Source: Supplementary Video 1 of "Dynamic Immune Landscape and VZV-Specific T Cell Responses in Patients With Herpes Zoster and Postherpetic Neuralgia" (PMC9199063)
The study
The authors profile blood immune cells from patients with shingles, with and without lasting nerve pain, and use a cultured sensory-neuron-like cell line to test whether the cytokine TNF-α affects calcium.

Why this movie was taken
By its file name and the caption this is the PBS (vehicle control) recording; companion videos use 125, 250 and 500 ng/mL TNF-α. Nothing printed in the frames confirms the treatment. ND7/23 cells, a dorsal root ganglion neuron-derived line, were differentiated for 3 days with cAMP and NGF, then loaded with the calcium dye Fluo-4 AM (green, brighter when cytosolic calcium rises). Green is overlaid on the grey bright-field image in a single panel. Confocal microscope, excitation 488 nm. The methods give seven baseline readings before the addition, then one reading per second for 300 s; the file has 100 frames, so its exact frame interval and the moment of addition are unsure. No scale bar or clock.

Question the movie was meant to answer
Does the Fluo-4 signal in these cells change during the recording with PBS, and if so when and in which cells?

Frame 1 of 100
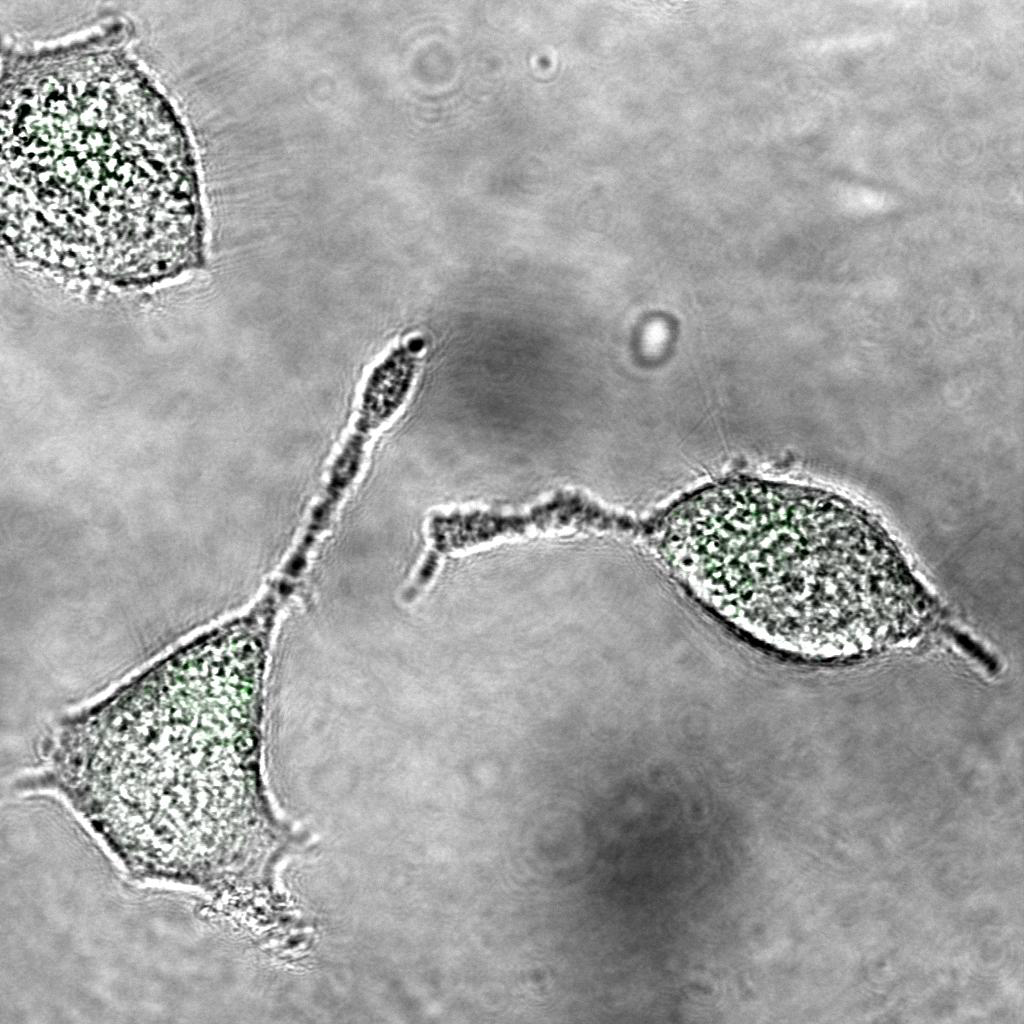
These are three ND7/23 cells, a hybrid line of neuroblastoma and dorsal root ganglion neuron used as a stand-in for sensory neurons. After cAMP and NGF, two show neuron-like polarity: a triangular soma sends out one long, beaded process with a swollen tip, probably growth-cone-like, and a spindle-shaped soma carries a process at each pole. The third is cut off by the field edge, with fine fibres, probably filopodia or retraction fibres, anchoring its margin.

In neurons generally, pumps and exchangers hold resting cytosolic calcium near 100 nM, against millimolar levels outside and a large store in the ER. Opening plasma-membrane channels or ER release channels lets calcium rise within seconds, and Fluo-4 brightens as it binds it. The companion videos ask whether TNF-α triggers such a rise; this presumed PBS recording tests whether adding fluid, or time and illumination alone, does so.

For now the cells appear to be at rest. Fluo-4 is faint in all three somata, uneven within each, and barely detectable in the processes, whose thin volume holds little dye. Because Fluo-4 reports at a single wavelength, the brighter patches may reflect dye loading or cell thickness rather than higher calcium, so each cell must be compared with its own baseline.

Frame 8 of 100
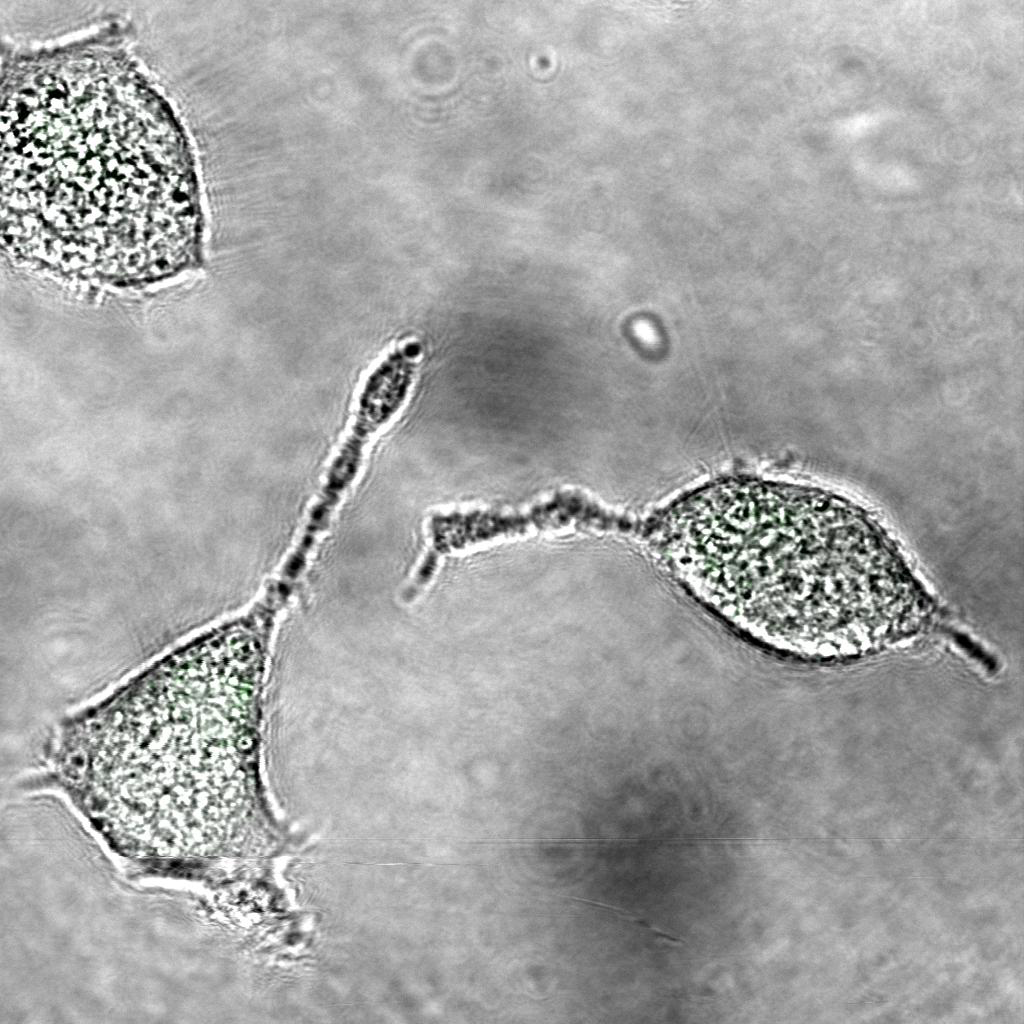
The three cells stay at rest through what are probably the baseline readings: no soma brightens, and no calcium wave crosses a cell or enters a process. Instead, Fluo-4 fades by about a sixth in every soma, most in the brighter patches, which lose about a quarter. A steady fade shared by three separate cells, starting at once, fits bleaching of dye better than three cells lowering calcium together, though a small focus change could add to it. The triangular cell's process is already drawing back, by nearly 2% of its length, while its neck holds.

The base of the triangular cell looks abruptly altered only in this frame, but a sharp break across the scan, with streaks in the medium beyond the cell, points to a mechanical disturbance rather than retraction. Coming right after seven undisturbed frames, it probably marks the PBS addition, though nothing printed confirms this. If the scan runs downward, most of the somata were recorded before the disturbance, so this frame cannot yet show their response. In many cells, fluid shear can open mechanosensitive channels and admit calcium, so the next frames test that effect.

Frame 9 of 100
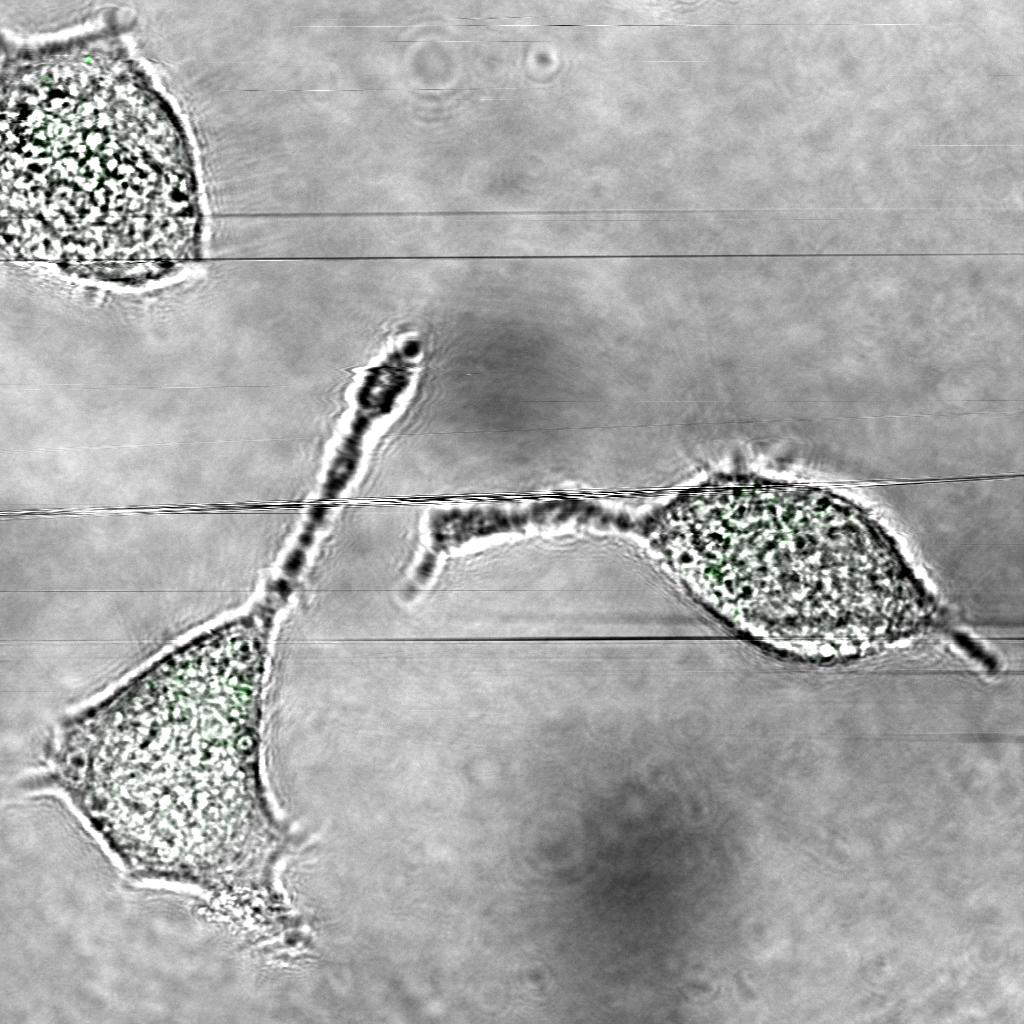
The cells are now being sampled during the presumed PBS addition, and none has answered with a calcium rise. Scan breaks run across the whole field, and a loose particle beside the spindle-shaped cell has vanished, probably swept off by moving fluid. Yet Fluo-4 stays faint in all three somata and their processes; the few specks that differ, including one near the top of the field-edge cell, are too small and isolated to count as a response.

The triangular cell's base is continuous again, which supports the earlier reading of mechanical disturbance rather than retraction. All the cells keep their places, so their adhesions withstand the disturbance. The jagged process tip and darker processes probably reflect jolting and a focus shift.

In sensory neurons, stretch-gated channels such as Piezo2 open within milliseconds, so a large influx by that route should already be visible. Release from the ER through IP3 receptors can lag by seconds, so a slower response remains possible.

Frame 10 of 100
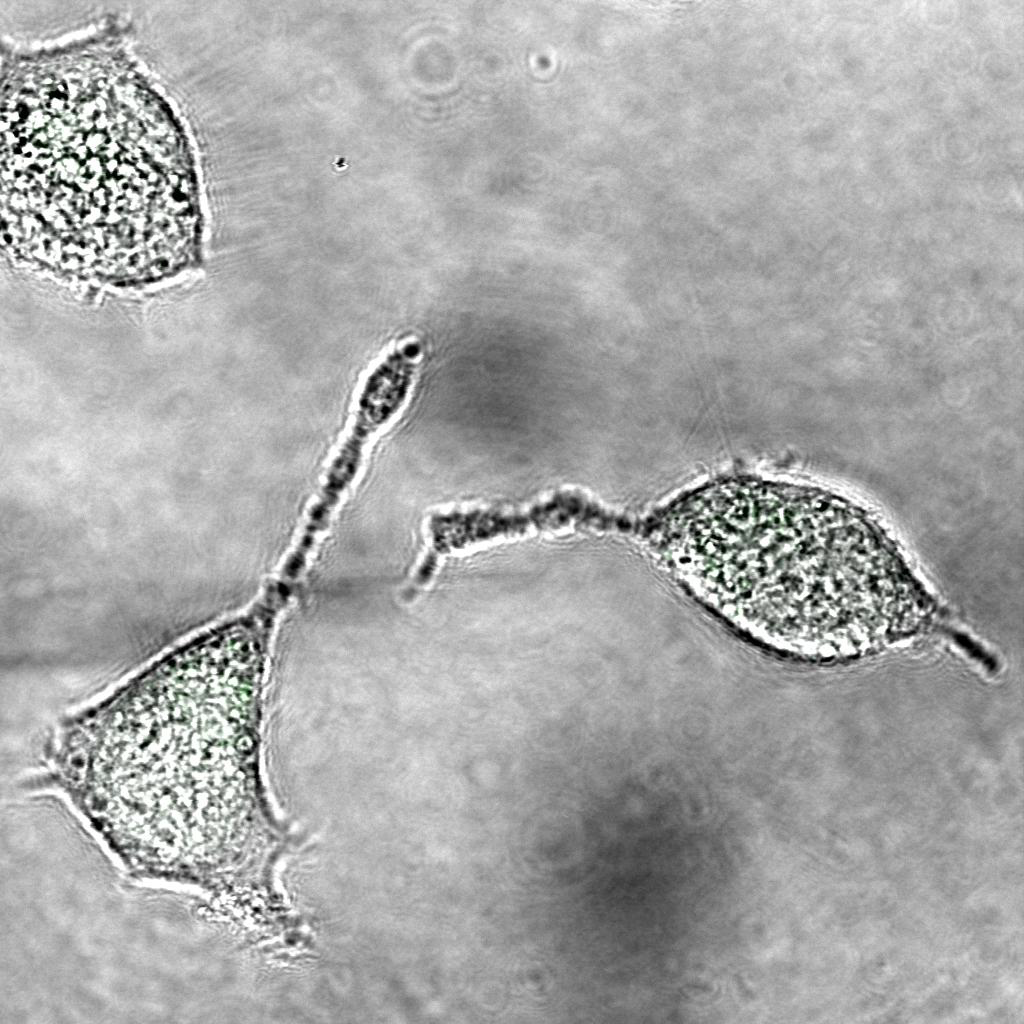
The cells come through the presumed PBS addition intact and still show no calcium response. The scan breaks have almost gone, leaving a faint band near the neck of the triangular cell, so the fluid is probably settling. That cell's process tip is again a smooth, granule-filled swelling behind its terminal bead, and the beads along the shaft are in place. This supports jolting and defocus in the last frame rather than the process contracting or swelling.

Fluo-4 remains faint and patchy in all three somata, and the few specks that differ in the spindle-shaped cell are no larger than earlier flicker. A membrane tear would probably have let calcium flood in and brighten a whole cell, so the lack of brightening argues against injury. Small, brief influxes through stretch-gated channels could still have been buffered or pumped out below detection. A delayed release from the ER is not yet excluded, because the elapsed time is uncertain.

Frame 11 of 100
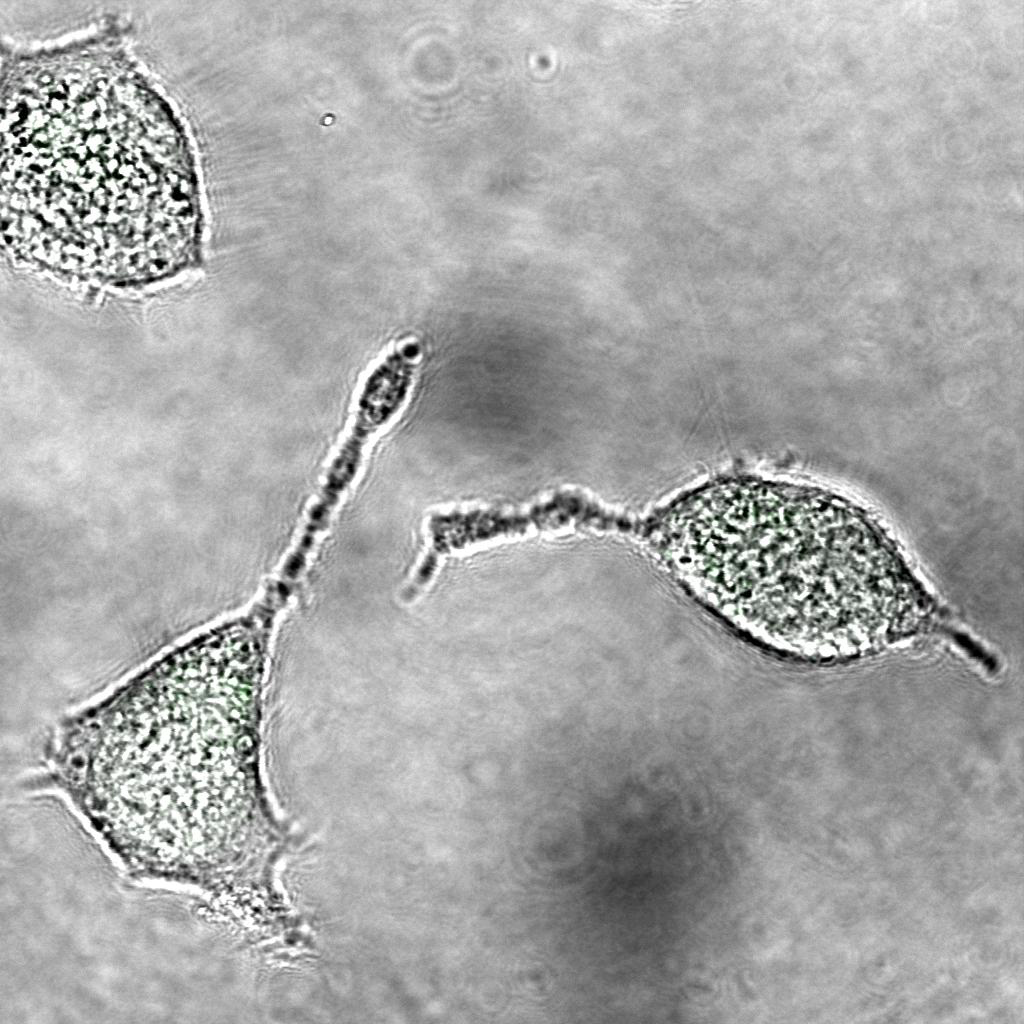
The three cells stay close to rest now that the disturbance has passed. Fluo-4 stays faint and patchy in every soma, with the same slightly brighter rim along the process-side edge of the triangular cell, and no signal spreads into the processes. The spindle-shaped cell alone gains a trace of diffuse signal in the half near its short process, about a fifth above the previous frame there. This could be a very small calcium rise after the jolt, but the step is so faint that display or compression effects could also produce it.

The last scan band beside the triangular cell's neck has gone, although a loose particle near the field-edge cell has shifted, so the medium is probably still drifting gently. The beads and process tips hold their positions within this one frame, so adhesions look unaffected. This first frame free of scan breaks makes it less likely that the disturbance was hiding a large sustained calcium rise. It does not exclude a brief influx cleared between frames, or a slower ER release still to come.

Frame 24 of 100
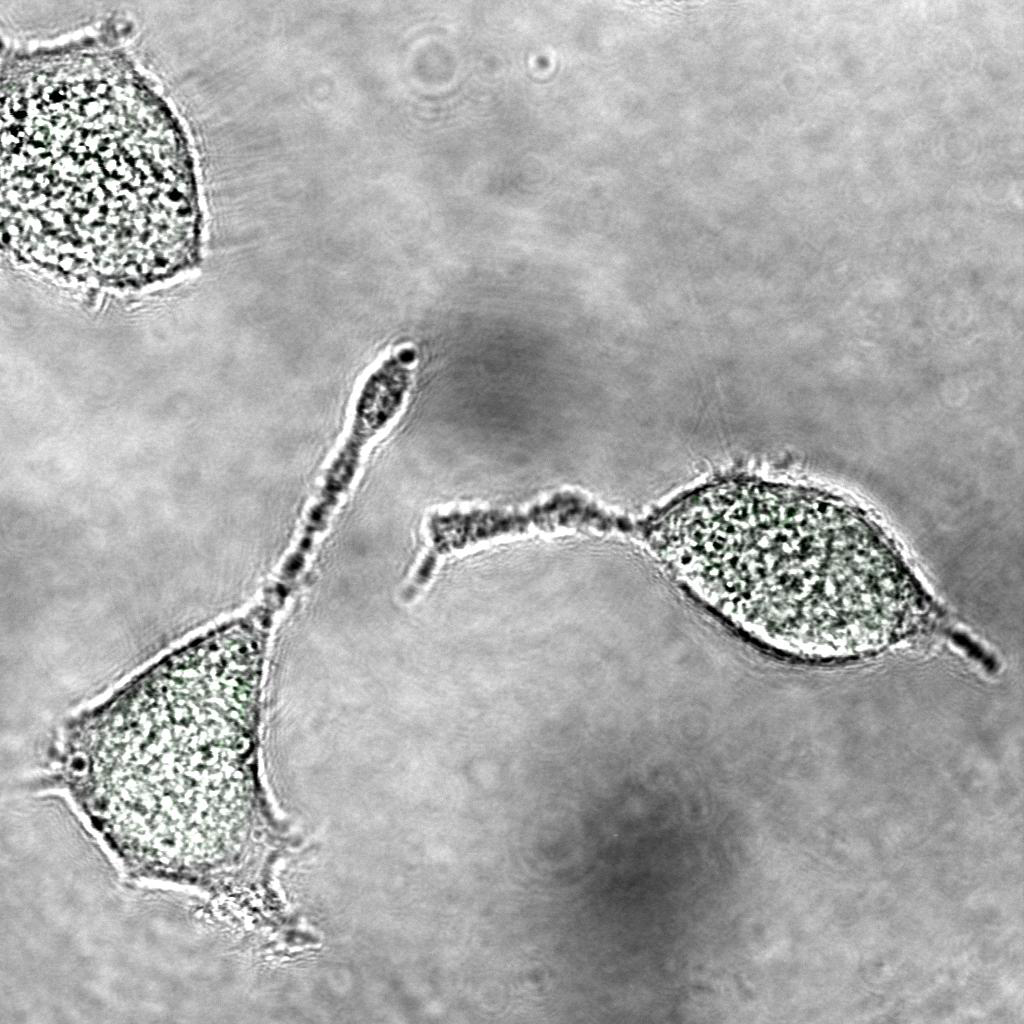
The somata begin two opposite Fluo-4 changes after the presumed PBS addition. The patches that were bright at the start keep fading, most in the field-edge cell, as expected if dye held there is bleaching. Outside the patches, a diffuse signal starts to climb from about frame 18, most clearly in the spindle-shaped cell's half near its short process and in the triangular soma, and less in the field-edge cell. The changes nearly cancel, so each whole soma still looks close to baseline. No wave crosses a cell and the processes stay almost signal-free. A slow calcium rise is possible; so is dye leaking from organelles into the cytosol. A prompt IP3-driven release, which in many cells begins within seconds, is now less likely: sixteen frames have passed since the disturbance, at least 16 s if each is one of the one-per-second readings.

The triangular cell's process tip draws back by about another 2% of the process length, while its neck and the spindle-shaped cell keep their places, so whole-field drift does not explain it. The field-edge cell's free margin also eases inward slightly. Because the process was already shortening before the disturbance, relaxation after the jolt cannot be the sole cause; ordinary actomyosin tension against weak adhesions is one candidate.

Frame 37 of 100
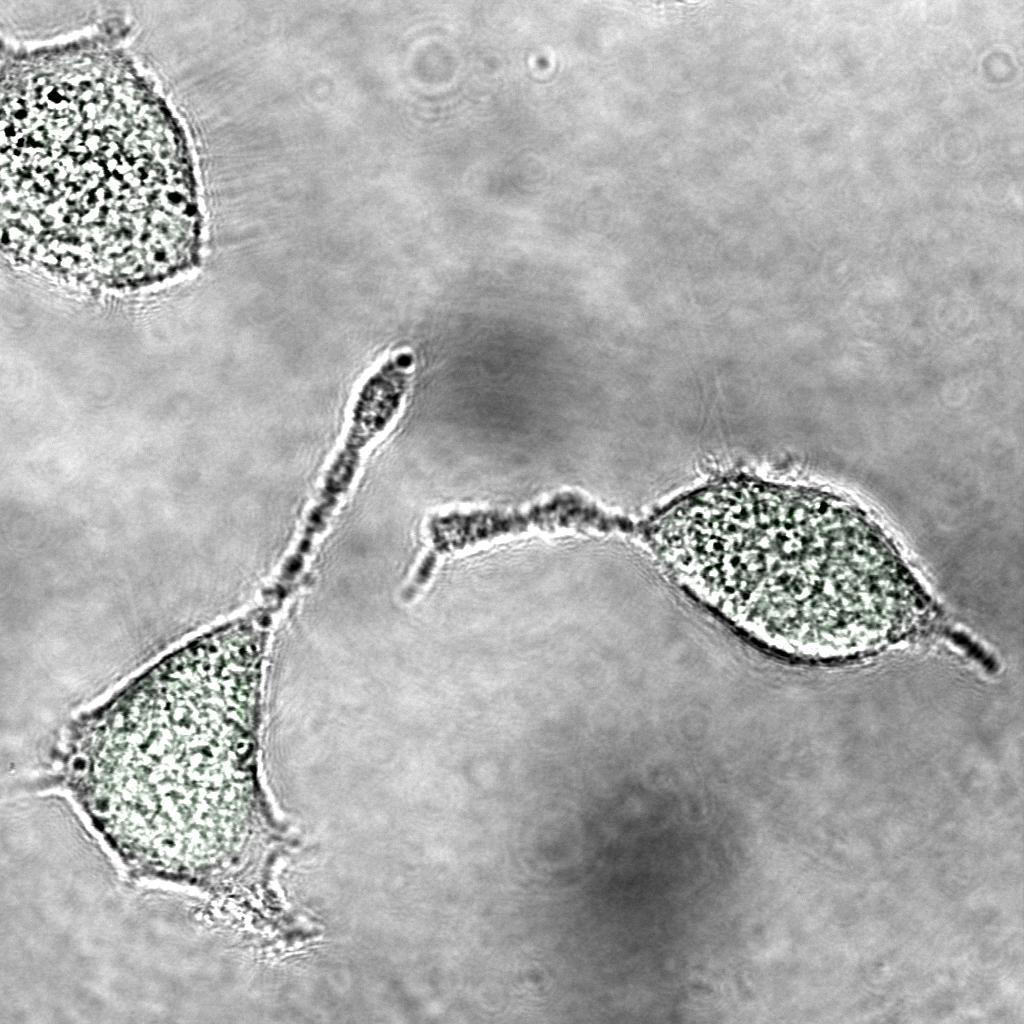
The triangular and spindle-shaped cells now show a slow, diffuse Fluo-4 gain that outweighs the fading of their early patches. Across this interval the whole-soma signal rises by about a third in the triangular cell and a quarter in the spindle-shaped one, where the half near the short process leads. In the field-edge cell the diffuse signal also edges up, but its patches keep fading and its total stays nearly level. No wave spreads and the processes stay almost dark. A slow calcium rise is possible, as are movement of dye from organelles into the cytosol or a focus shift. Bleaching alone would dim the dye, so it cannot explain the gain.

The cells are still remodelling. The triangular cell's process tip continues its small, slow retreat while its neck holds, which fits gentle tension along the process. In the field-edge cell, a short spike on the lower margin fades from view, probably by retraction or leaving focus. Dark granules near its free margin change position relative to one another, probably through organelle transport, though some may be drifting into focus.

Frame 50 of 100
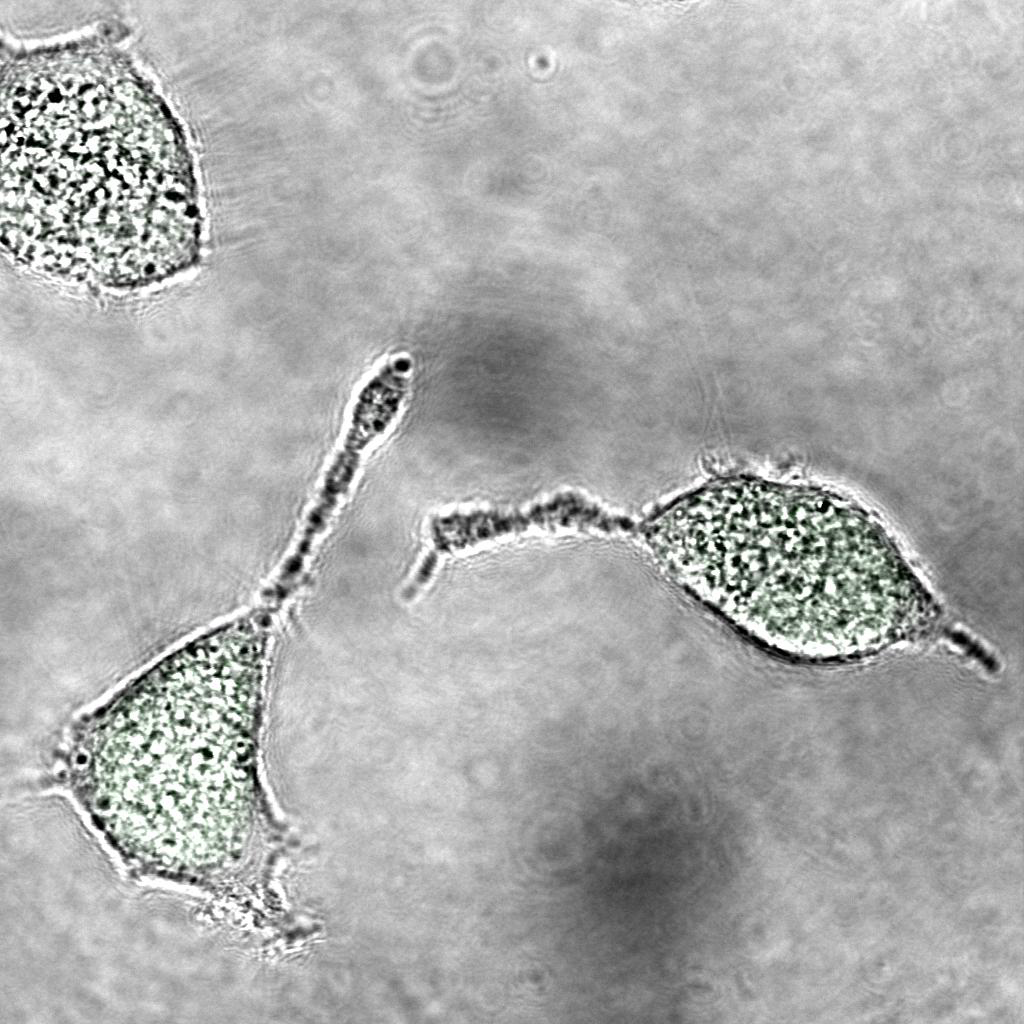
The Fluo-4 gain keeps growing steadily in the triangular soma, by about a fifth over this interval, and in the spindle-shaped cell, by about a quarter, with the half near its short process still ahead. It remains diffuse and shows no peak. ER release through IP3 receptors often gives a peak or a spreading wave, and neither appears here; a slow shift in the balance of leak and pumping, dye redistribution or a focus change fits better. The field-edge cell's total stays nearly level as its patches fade and its diffuse signal rises.

Organelles keep moving in the field-edge cell. One dark granule near its lower corner steps toward the lower margin within a frame or two, midway through the interval, and then pauses, while the nearby granules stay almost in place. This stop-and-go movement strengthens the case for motor-driven transport along the cytoskeleton over focus drift, though Brownian motion or movement in depth could contribute.

The triangular cell's process tip retreats a little further while its neck holds, so slow tension along the process probably continues.

